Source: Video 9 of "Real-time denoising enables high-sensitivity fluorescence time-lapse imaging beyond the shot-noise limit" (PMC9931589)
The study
The authors develop DeepCAD-RT, a self-supervised deep-learning method for removing noise from fluorescence recordings, and test it on several sensors and animals using a custom two-photon microscope.

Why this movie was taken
It is the test on a sensor other than calcium. Wild-type (C57BL/6J) mice received AAV in visual cortex so that cortical astrocytes express GRAB-ATP1.0 (green, reports extracellular ATP). Before imaging, tissue was injured with a stationary laser focus (200 mW, 5 s); a single plane 20 µm above the injury site was then filmed in head-fixed, awake mice. After a title card, three panels show the same field: raw data (about 10% of the emitted light), the raw data processed by DeepCAD-RT, and a simultaneous recording with about tenfold more photons as reference. The lower row magnifies the yellow boxes. Acquisition 30 Hz; the matching figure uses 67 ms per frame (assumed to be the same recording). Clock in seconds; scale bars 50 µm and 20 µm (magnified).

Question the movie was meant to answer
What ATP sensor signals can be seen in this plane, where and when, and how do the three versions compare?

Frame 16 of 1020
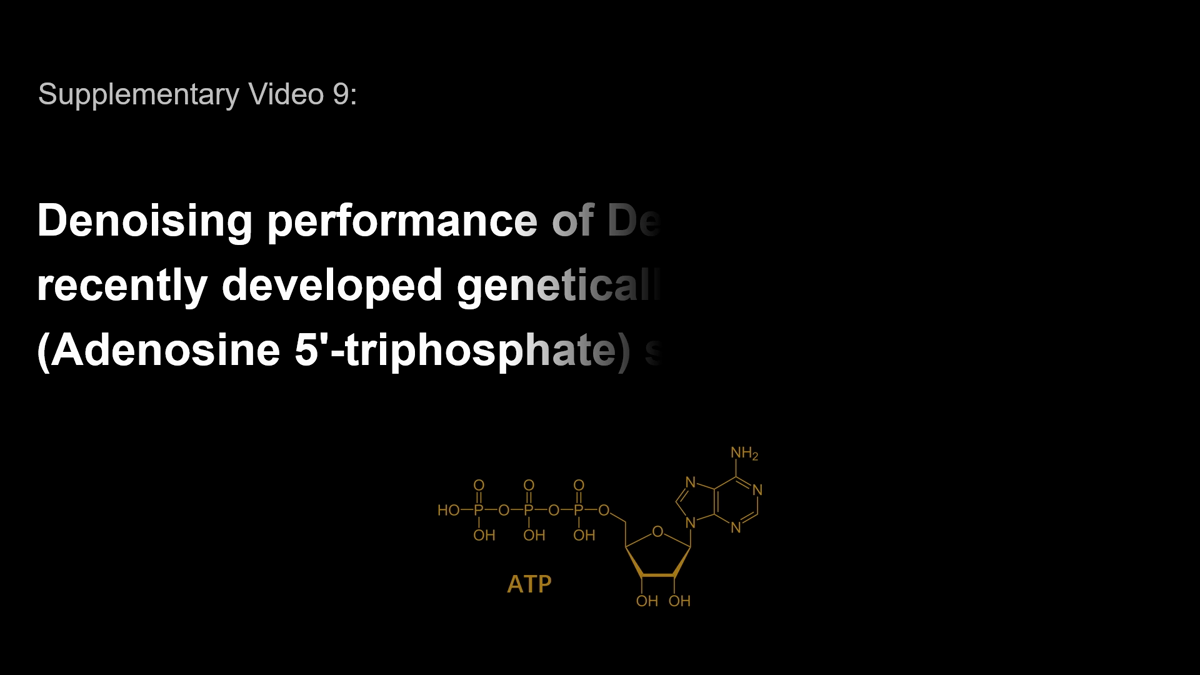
Astrocytes in the visual cortex of an awake mouse are the reporters here: they carry GRAB-ATP1.0 on their surface, so their fine, space-filling processes sample the fluid around neurons, microglia and vessels. From other work, the sensor is built on a P2Y1 receptor coupled to a circularly permuted GFP, and it brightens when ATP (or ADP) binds outside the cell. Cells hold ATP at millimolar levels, while ectonucleotidases keep it very low outside, so a torn membrane, an opened channel or vesicle release should each give a local rise that fades as ATP diffuses and is broken down. Extracellular ATP also acts as a damage signal, driving calcium responses in astrocytes and drawing microglial processes through P2Y12.

A laser focus injured the tissue before filming, and the imaged plane lies 20 µm above that site. The movie therefore asks whether ATP rises there as a broad spread from the wound or as separate local events, and whether denoising recovers them faithfully from few photons.

No tissue is visible yet: this frame is a title card with the ATP molecule drawn, so the astrocytes' resting signal and their response to the injury cannot be judged.

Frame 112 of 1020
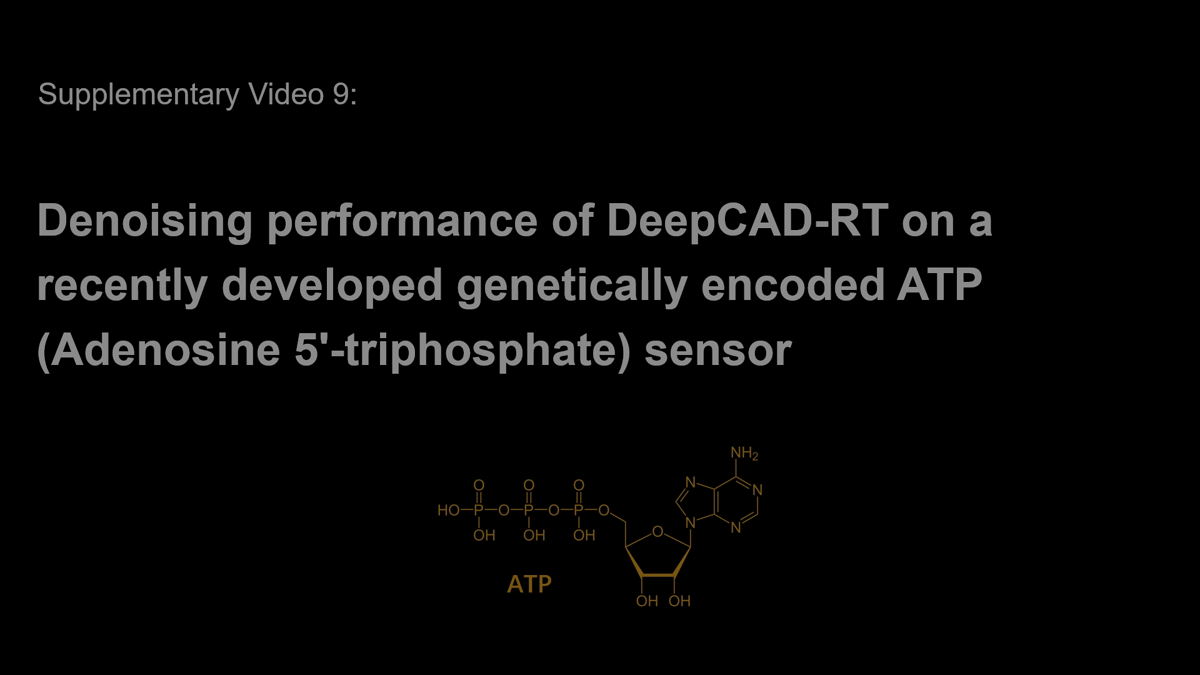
The astrocytes have still not been shown: the title card only completes and begins to fade, so this interval says nothing about extracellular ATP, and no time in the recording has passed.

The card calls the reporter an ATP sensor, and that name sets a limit on what later brightening can mean. A rise in GRAB-ATP1.0 signal will report nucleotide reaching the outer face of an astrocyte's membrane, but it will not say which cell released it. Neurons, microglia, vessel cells, damaged cells or the astrocytes themselves could all be the source. Because the laser injury came before filming, the first tissue frames may also not be a true resting state; ATP could already be raised, or already cleared. The useful evidence will be each event's onset, spread and decay, and whether it appears in the high-photon reference as well as in the denoised panel.

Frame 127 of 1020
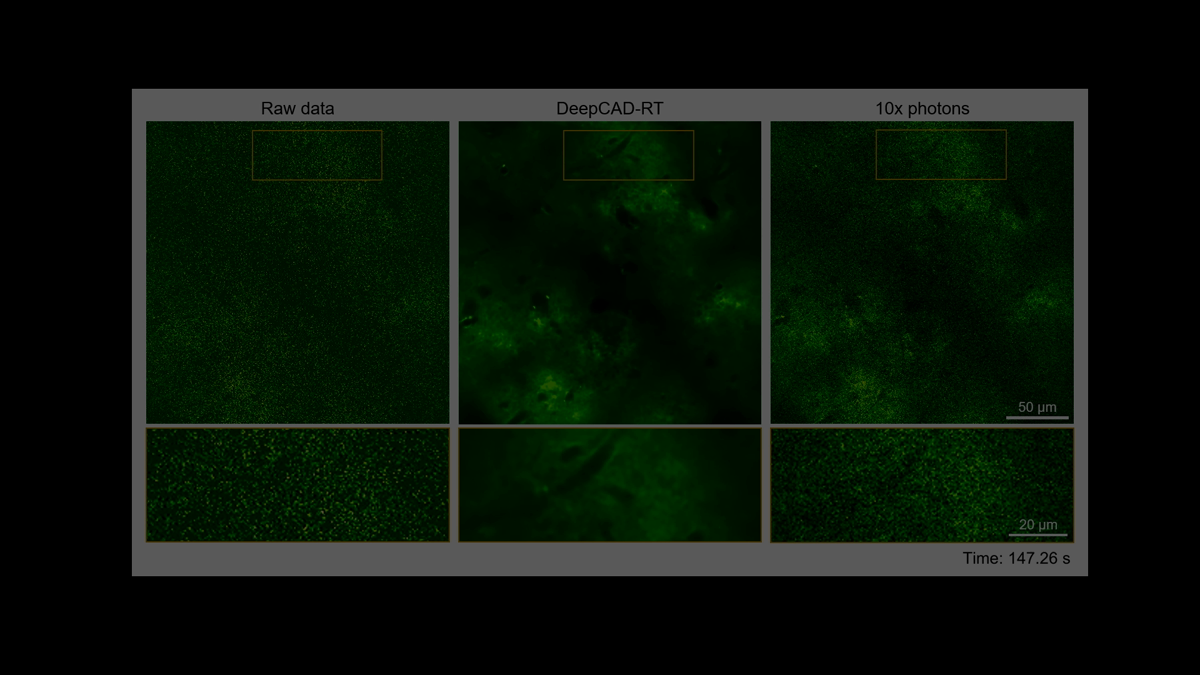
The astrocytes now come into view as a patchy, sensor-bearing meshwork, with brighter domains a few tens of micrometres across, about the size of single astrocyte territories or small groups of them. Sharp dark gaps interrupt it: the rounded ones are probably neuronal cell bodies, and the elongated one in the magnified region is probably a capillary, since neither carries the sensor.

One frame cannot separate raised ATP from uneven viral expression, so these patches are best taken as a baseline. No discrete flash or wave front stands out, but the panels are still fading in, so overall brightness means nothing yet. The high-photon reference shows the same main bright domains and larger gaps as the denoised panel, which supports them as real tissue structure; the raw data barely hint at them.

The clock reads 147.26 s, so the clip opens well into the recording, and any earlier ATP release is not shown.

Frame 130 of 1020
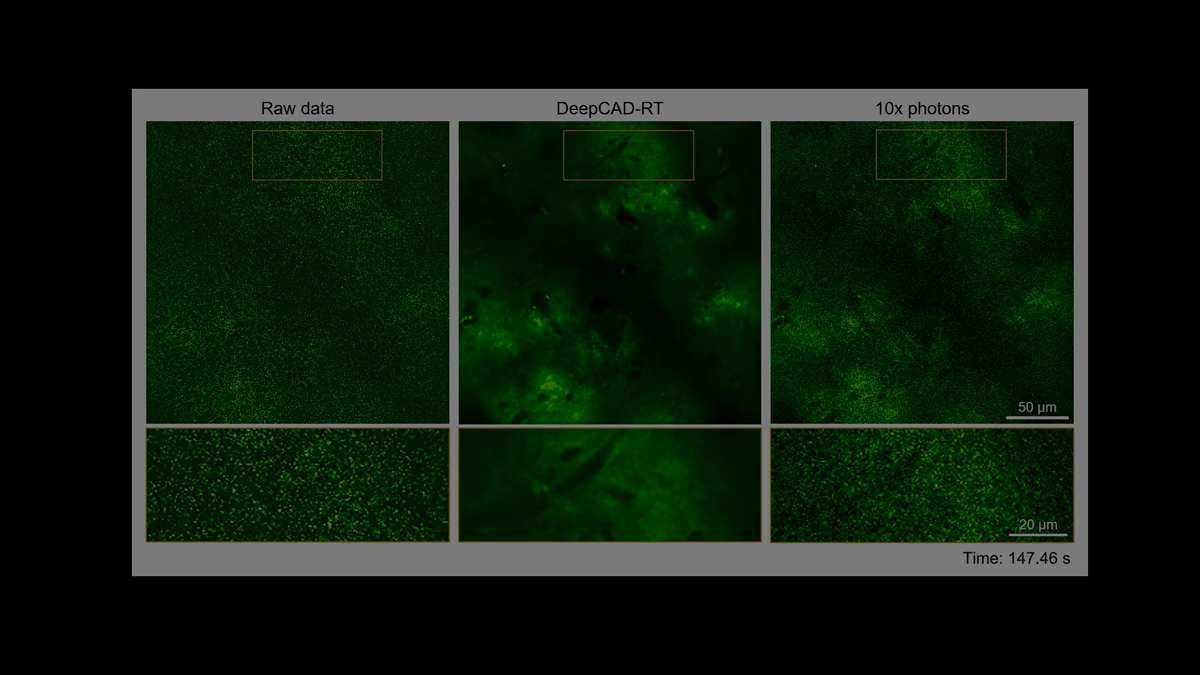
The astrocytes show no ATP event over these 0.20 s. The whole meshwork brightens evenly, along with the border around the panels, so this is the fade-in rather than more nucleotide binding the sensor. The same bright domains keep their positions and relative strengths in both the denoised and high-photon panels, which fits a stable pattern of sensor expression or a slowly changing ATP level.

The interval is also short for extracellular signalling. With diffusion slowed by the winding spaces between cells, ATP would probably spread only about 10 µm in this time, so even an ongoing release would still look local, and none is visible.

The elongated gap in the magnified region is now clearer, roughly 30 µm long and about 6 µm wide, and a hint of it appears in the reference. That size supports the earlier reading of a capillary segment crossing the plane, though no blood flow is visible to confirm it.

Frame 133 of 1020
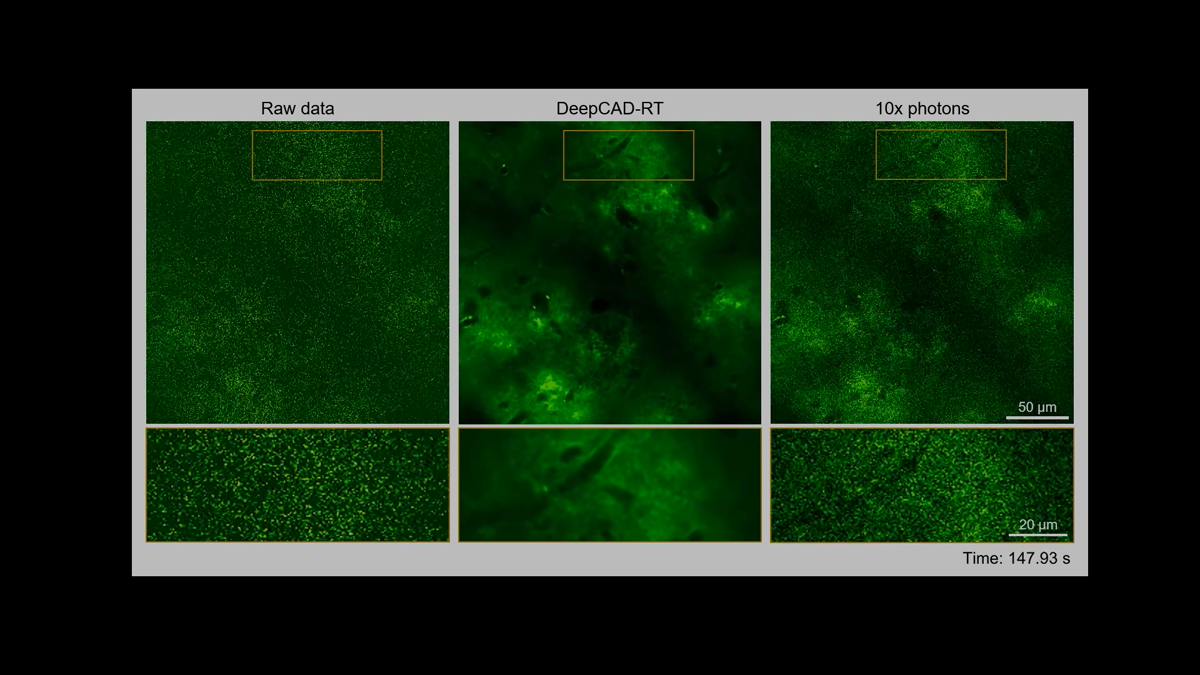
The astrocytes still report no distinct ATP release over this 0.47 s. The meshwork keeps brightening together with the panel border, so the fade-in accounts for the rise, and no domain gains on its neighbours or sends out an expanding front. The strongest domains hold their places in the denoised panel and the high-photon reference. That rules out a large, fast event in this plane during this half-second, but not a slow leak from the wound 20 µm below: if release and breakdown by ectonucleotidases were in balance, the sensor would sit at a steady raised level that looks the same as uneven expression.

The elongated gap now shows in the reference too, as a dark streak in the same place and orientation, so it is a real sensor-free structure. A capillary segment, probably bordered by astrocyte endfeet, still fits it best.

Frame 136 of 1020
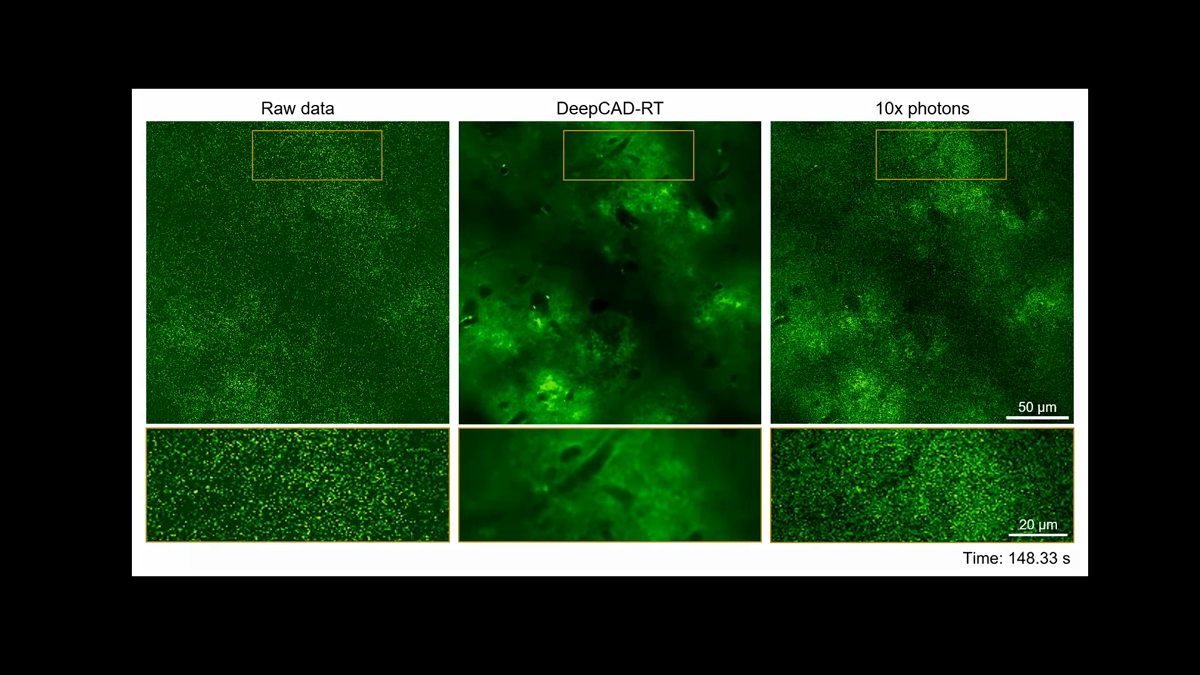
The astrocytes show no ATP event over this 0.40 s: the sensor pattern stays fixed as the fade-in finishes. The panel border is now fully white, so from here a local brightening can be read as more nucleotide binding the sensor, and this moment can serve as the baseline, though not necessarily an uninjured one.

A few small, very bright points beside the dark gaps, probably at the edges of cell bodies, keep their places in both the denoised panel and the high-photon reference. A puff of ATP would spread and fade, so these are more likely autofluorescent lipofuscin granules or dense sensor than release sites.

The broad, soft-edged dark band through the middle of the field also persists in both. It probably reflects weak expression or the shadow of a vessel above the plane, rather than locally low ATP, which diffusion would tend to even out.

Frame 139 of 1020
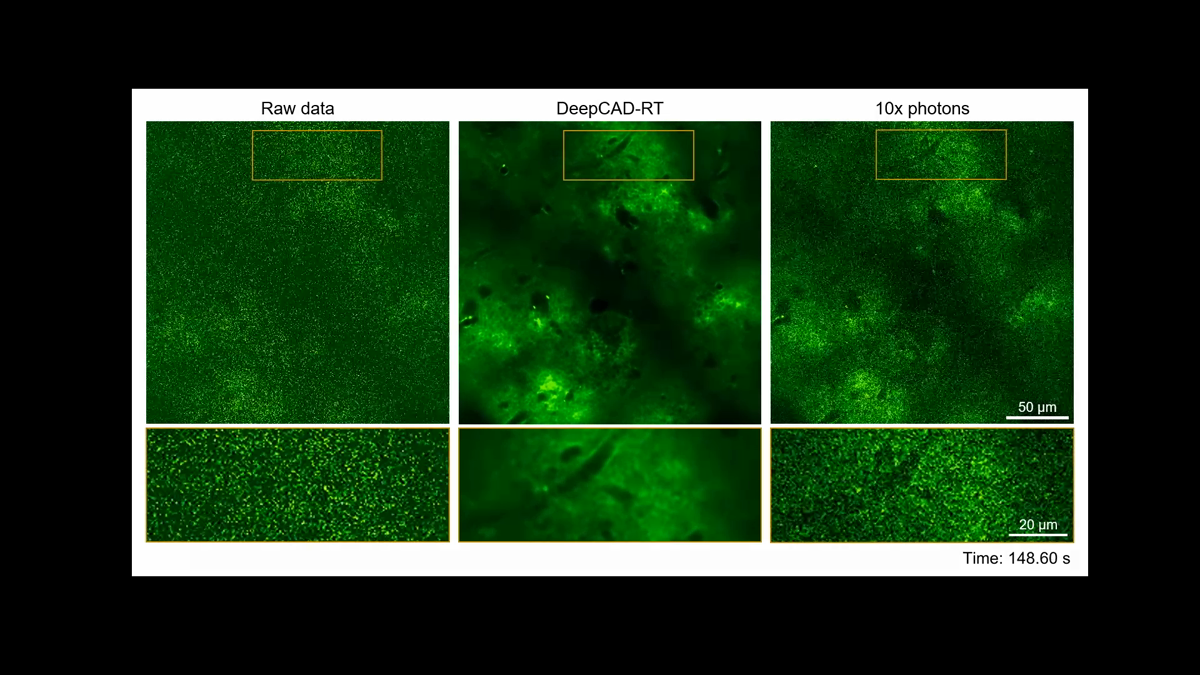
The astrocytes show no ATP event over these 0.27 s, and because the fade-in is over, this is the first interval in which steady brightness is real evidence. The sensor-bearing domains, the sensor-free gaps and the small bright points keep their places and relative strengths in both the denoised panel and the high-photon reference. The raw panel's grain reshuffles, but no matching patch rises in the reference, so this is photon noise rather than nucleotide binding.

From other work, GRAB-ATP sensors brighten within about a second and take several seconds to dim after ATP is removed. A sizeable release in this plane should therefore outlast this interval as a growing or fading patch, and neither is visible. Any ATP still leaking from the wound 20 µm below is probably weak, steady or cleared before it reaches these processes.

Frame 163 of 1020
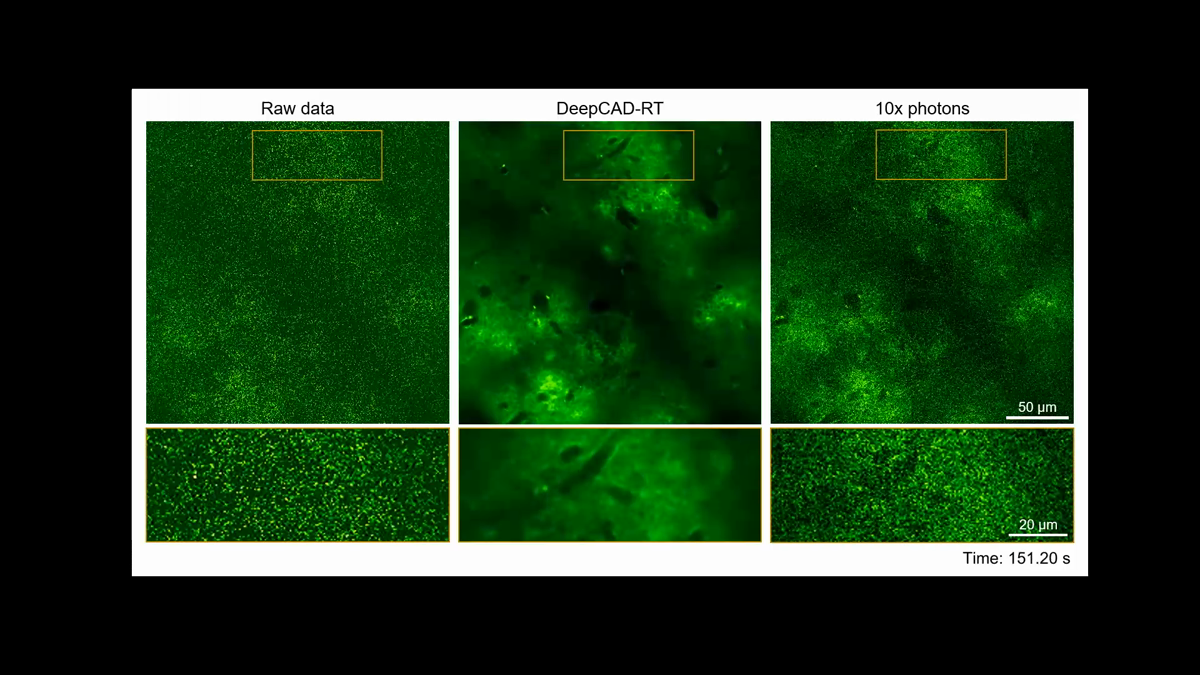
The astrocytes again show no distinct ATP event, now over 2.60 s, which is a stronger test than the earlier sub-second intervals. From other work, the sensor's rise takes about a second or less, so a sizeable release early in this window should have become a visible patch. Instead, the bright domains keep their outlines and relative strengths in both the denoised panel and the high-photon reference, with no clear local gain. The only change is a very faint rounded brightening about 40 µm from the probable capillary in the last 0.2 s. It appears in the denoised panel alone, so it may be a true onset or signal borrowed from neighbouring frames. Weak or very small releases could still be hidden in the reference's photon noise.

This steadiness favours uneven sensor expression as the main source of the pattern, although a balanced slow leak of ATP remains possible. The wound below is not sending a visible wave through this plane now. The probable capillary and the small oval gap beside it, perhaps a cell body or another vessel profile, also persist, so the awake animal's movement has not carried the tissue far out of focus.

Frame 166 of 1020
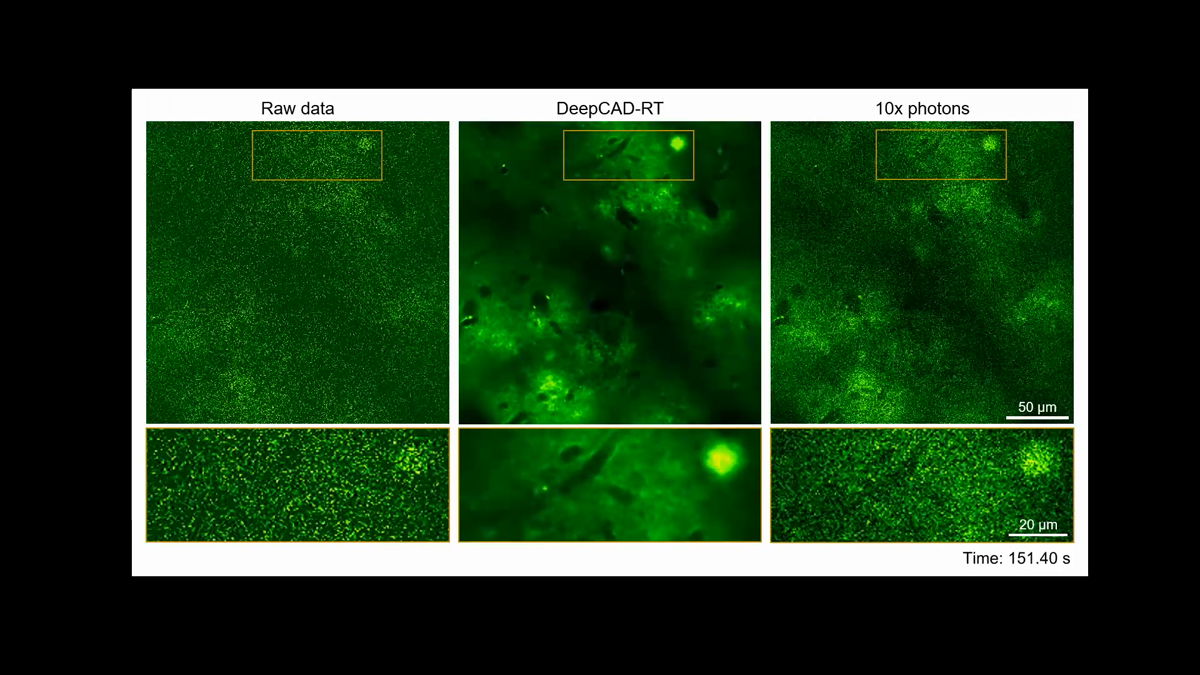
The astrocytes now report the first clear ATP event: a round patch about 12 µm across, roughly 40 µm from the probable capillary. It appears in the denoised panel and the reference, and even as a grain cluster in the raw data, so it is real nucleotide binding rather than a denoising artefact.

The patch reached this size within 0.20 s, from at most a faint glow. That onset is faster than the roughly one-second rise I expected. A sudden, near-point release would fit, since ATP slowed by winding extracellular spaces could spread about this far in that time. Vesicle fusion, channel opening or a small membrane rupture could each be the source, which the sensor cannot identify.

The other domains stay steady, which argues against a wave rising from the wound, although injury may have provoked this release. Because the reference rises only now, the faint denoised glow just before it is not independent evidence of an earlier onset.

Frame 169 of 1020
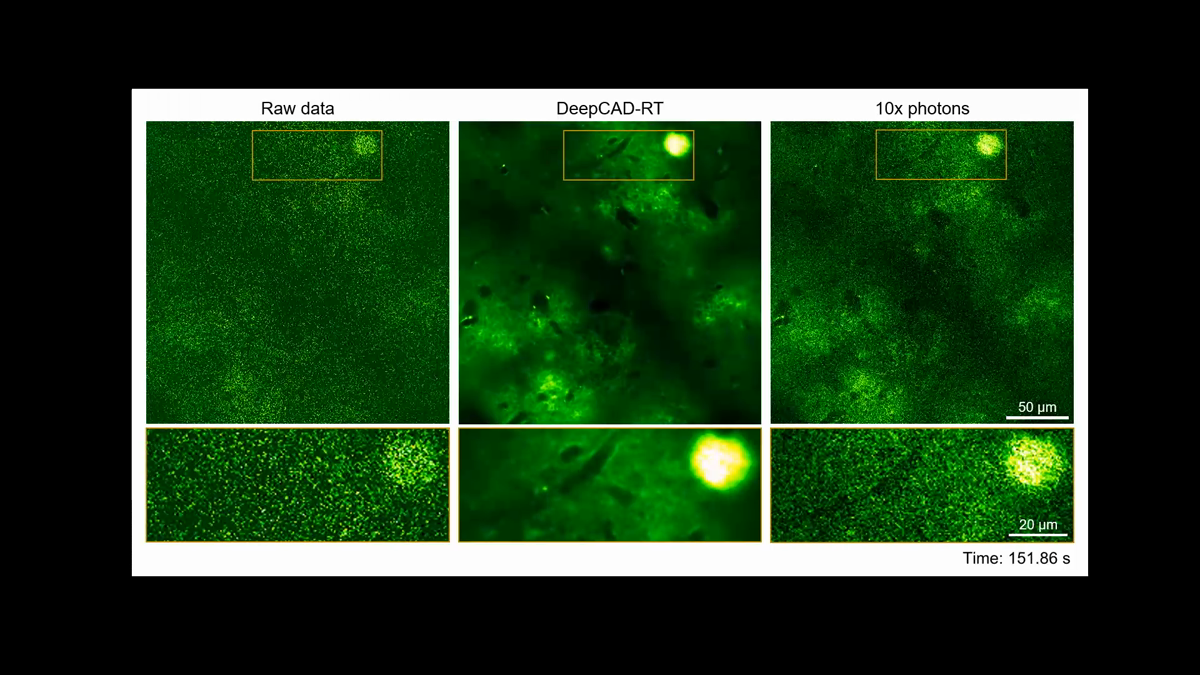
The ATP event is still growing: nucleotide has spread to a wider shell of astrocyte membrane and more sensor is bound. Over 0.46 s the patch widens from about 12 to 20 µm and brightens strongly, in the reference and more faintly in the raw data as well as in the denoised panel.

Most of the growth comes in the first 0.26 s, then the edge slows. A brief release from a near-point source would do this, as ATP dilutes and ectonucleotidases break it down, although sensor saturation or a clipped display could also hide later change in the core. Some apparent widening may simply be the dim rim crossing the visible threshold as the sensor fills.

The nearly round outline suggests diffusion through extracellular space rather than the filling of one branched cell. The probable capillary and distant domains do not brighten, so the event remains local, with no sign of a relayed wave.

